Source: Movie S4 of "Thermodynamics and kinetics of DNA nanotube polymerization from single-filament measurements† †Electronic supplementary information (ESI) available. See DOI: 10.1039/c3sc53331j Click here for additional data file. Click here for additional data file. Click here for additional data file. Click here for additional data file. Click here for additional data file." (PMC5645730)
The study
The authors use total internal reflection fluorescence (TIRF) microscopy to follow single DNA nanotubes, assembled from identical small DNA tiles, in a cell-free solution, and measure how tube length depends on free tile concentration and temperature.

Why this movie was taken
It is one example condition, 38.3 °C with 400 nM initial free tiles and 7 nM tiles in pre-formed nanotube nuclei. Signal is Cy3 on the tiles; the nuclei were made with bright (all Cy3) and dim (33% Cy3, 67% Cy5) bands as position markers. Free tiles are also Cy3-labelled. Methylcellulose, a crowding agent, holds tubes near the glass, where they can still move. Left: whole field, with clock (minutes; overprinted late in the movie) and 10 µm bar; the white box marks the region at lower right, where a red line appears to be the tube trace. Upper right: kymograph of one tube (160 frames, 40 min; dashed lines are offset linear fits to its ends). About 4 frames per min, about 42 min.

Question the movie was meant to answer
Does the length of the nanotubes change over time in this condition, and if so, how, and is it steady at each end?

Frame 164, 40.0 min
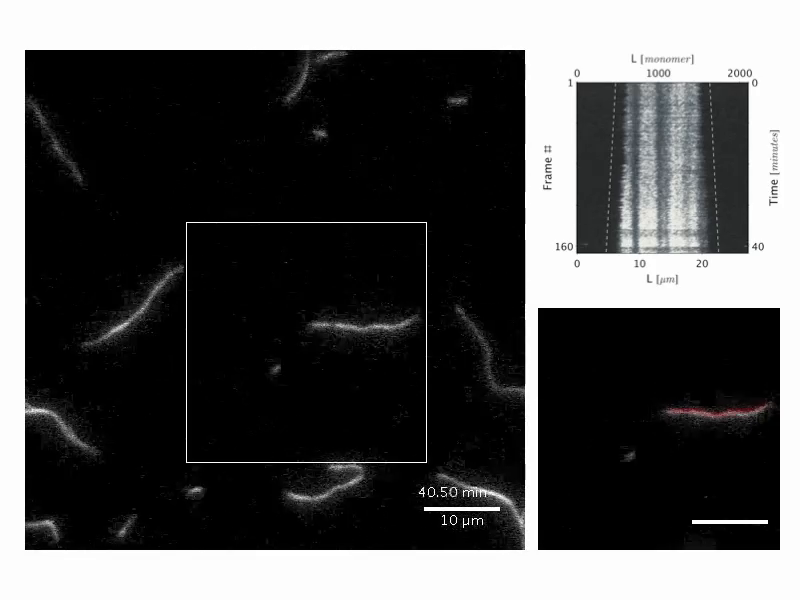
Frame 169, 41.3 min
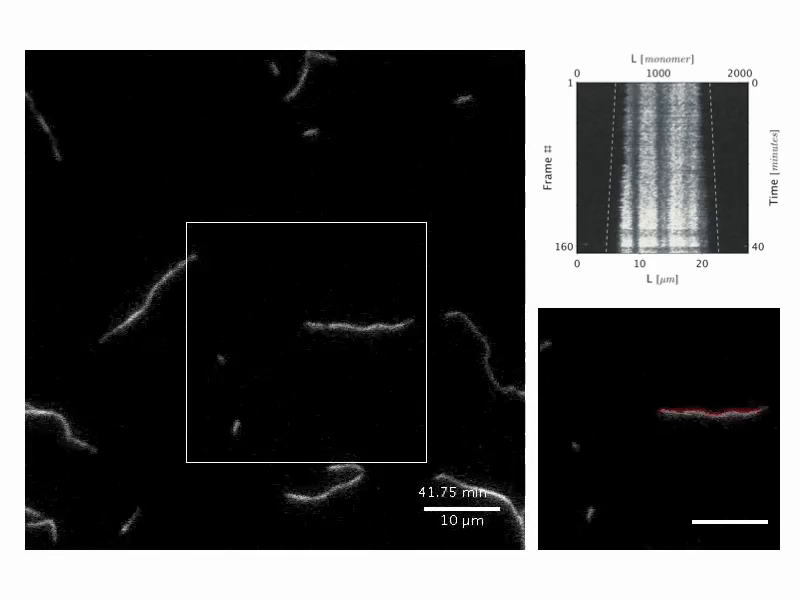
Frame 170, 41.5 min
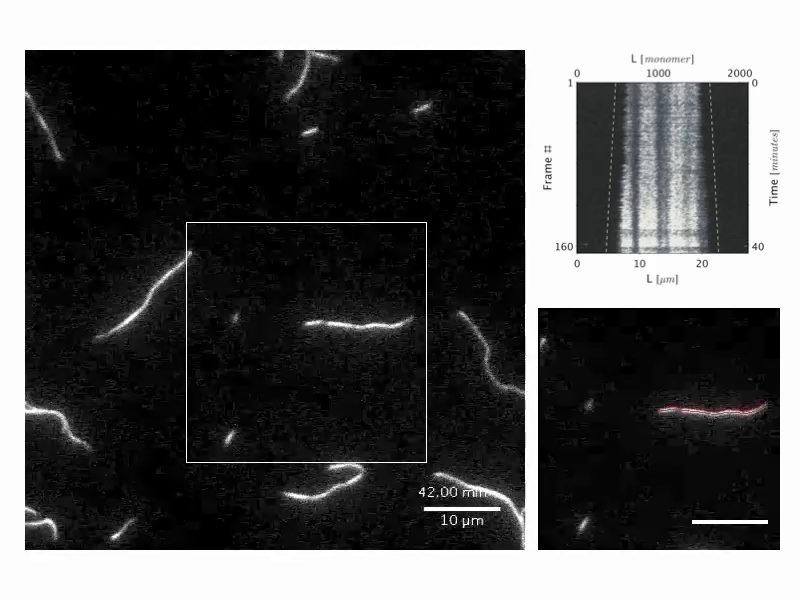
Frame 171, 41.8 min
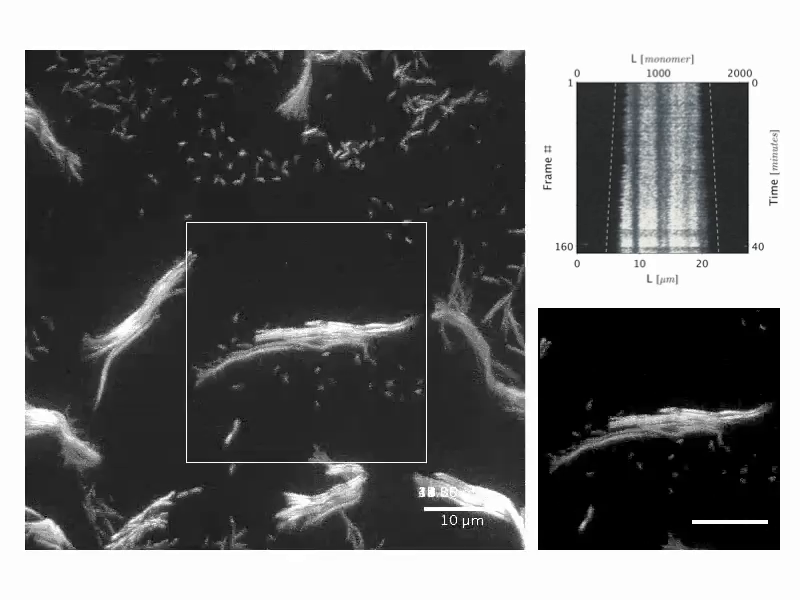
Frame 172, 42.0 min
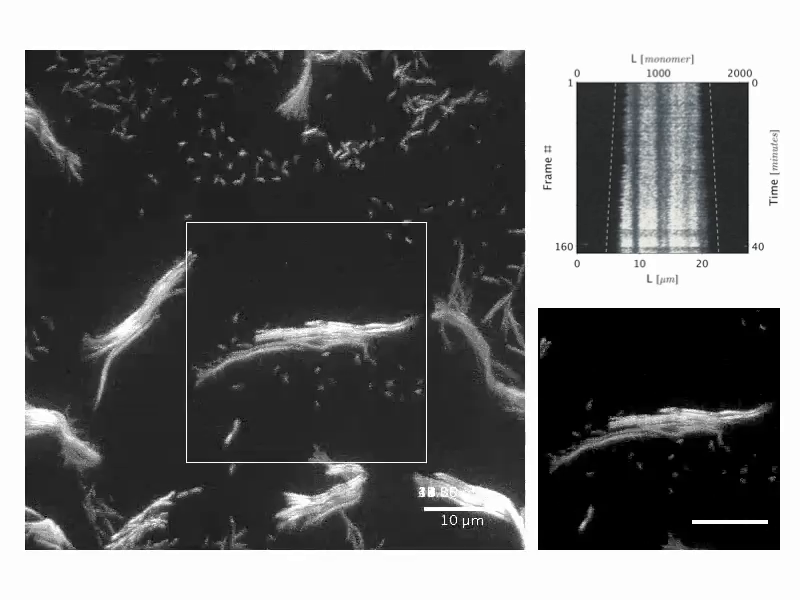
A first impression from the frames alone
A 6 µm tube probably breaks into unequal pieces. Seen: up to about 39.8 min the tube spans about 6 µm with a bright band at each end. From 40.0 min a piece of about 4–4.5 µm with one bright end remains, and a bright piece of about 2 µm moves independently. Lengths and signal roughly add up. Inference: scission of the wall, possibly at a band boundary or damaged site (light damage from Cy3 excitation is one option). End loss is far too slow. One broken tube would create two new growing ends.

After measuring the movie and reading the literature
A growing DNA tube snaps in two
In one event, between two pictures 15 seconds apart, a 6.5 µm DNA tube is replaced by pieces of about 4 and 2.3 µm whose lengths add up to it and whose brightness adds up to most of it, so the tube very probably broke; the cause cannot be told from one event.

The tests that would decide why this tube broke cannot be run on these files: there is no light-dose series, no flow control and no second colour. What follows concerns one event in one tube.

Near the lower left of Movie S4, a mobile tube about 6.5 µm long grows by about 0.084 µm/min over frames 105-163. It is whole at clock time 40.25 min and in two parts at 40.50 min. 

The parts largely account for the whole. Lengths add to 6.6-6.7 µm, with an error near 0.5 µm. Each part carries one of the two bright ends. Signal recovery is 90-101% by masks and profiles but 83-89% by fixed apertures, and the piece dims further in the next frames. Placing the parts end to end rebuilds the earlier profile with 3% residual, yet an unrelated speck given the same signal does as well. The fit supports size and position, not identity. No short tube is visible nearby beforehand.

Movie S1 supplies the main rival: short tubes lie along long ones, slide and leave. A departing side-bound tube should leave a full-length remnant still lit beneath it; this remnant is shorter. Loss from the tip is far too slow: the fastest listed shrinkage at this temperature gives about 0.04 µm in 15 s. I put scission at about 90%.

The first reader's suggested causes, a band boundary or light damage, remain untested. The cut is 2.1-2.5 µm from the tip, 0.3-0.7 µm off the bright-band edge, which is too imprecise to name a seam. A competing cause deserves weight: the largest dimming of the boxed tube in the movie, with blur and a shift of all tubes, comes one frame before the break. No other tube breaks then.

The paper already lists spontaneous scission as a reason to exclude tubes, pointing to Movies S1 and S2. I saw no clear break in 0 of 3 other movies, two of them only sampled. The paper does not describe this instance in the passages read. Figure 4B, labelled 42 min, best matches frame 161 at 39.75 min, and the stills on page S17 end at 32.75 min, so the printed single images predate the break. Figure 4C includes the piece unlabelled.

This is an undescribed example of a known process. One event gives no rate and no mechanism.

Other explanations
(1) Side-to-side bundle, a short tube sliding off as in Movie S1: about 4%. The remnant should stay about 6.5 µm long and lit under the departed end; it is 4.1-5.0 µm, and the piece's profile peak is about 900 against about 1000 at that end in frame 163. My numerical overlap fit kept the remnant short, so it is not a fair test and I do not count it. (2) Exchange at the field edge, the long tube leaving while two others enter: about 3%. The parent was wholly in view in frames 147-163; it would need two tubes to match by chance. The speck control shows profile shape alone cannot exclude it. (3) Two tubes touching end to end without a lattice joint: about 3%. The contour stays continuous with two bright ends whenever in view from about frame 108. Release of a true lattice joint would still be scission. (4) Blur hiding the middle: excluded, the parts separate by more than 5 µm and stay apart for 7 of 7 later frames. (5) End depolymerisation: excluded by rate.

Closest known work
PMC5645730 (opened): the source and nearest known; names spontaneous scission of these tubes as an exclusion criterion. Left as new: only this one undescribed instance in Movie S4. PMC12120994 (opened, passages): proposes more frequent fragmentation from joining defects in two-tile nanotubes, no filmed break in the passages read. PMC8196065 (opened, passages): suggests shear fragments nanotubes during encapsulation. Ekani-Nkodo, Kumar & Fygenson 2004, 'Joining and Scission in the Self-Assembly of Nanotubes from DNA Tiles': NOT opened, seen as a reference in the two papers above. PMC10785819 (search abstract only): growth and scission of crisscross ribbons, a different structure.

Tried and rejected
Tracing the tube to the start: about 3.0 µm in frames 11-37 and 4.2-4.6 µm in 60-63, a rise faster than the later growth rate, then out of view for much of frames 67-91; so identity and an earlier joining event are unsettled. Lengths in a check for edge-touching frames were corrupted by the border. Piece values at frame 166 in checks were cut by a wrongly placed box-line mask; a check replaces them. Profile fit as proof of identity: rejected by the speck control. Skeleton lengths as break detector and the 5,464 µm·min exposure: too noisy, no rate claimed. Growth of the new ends: too few frames.

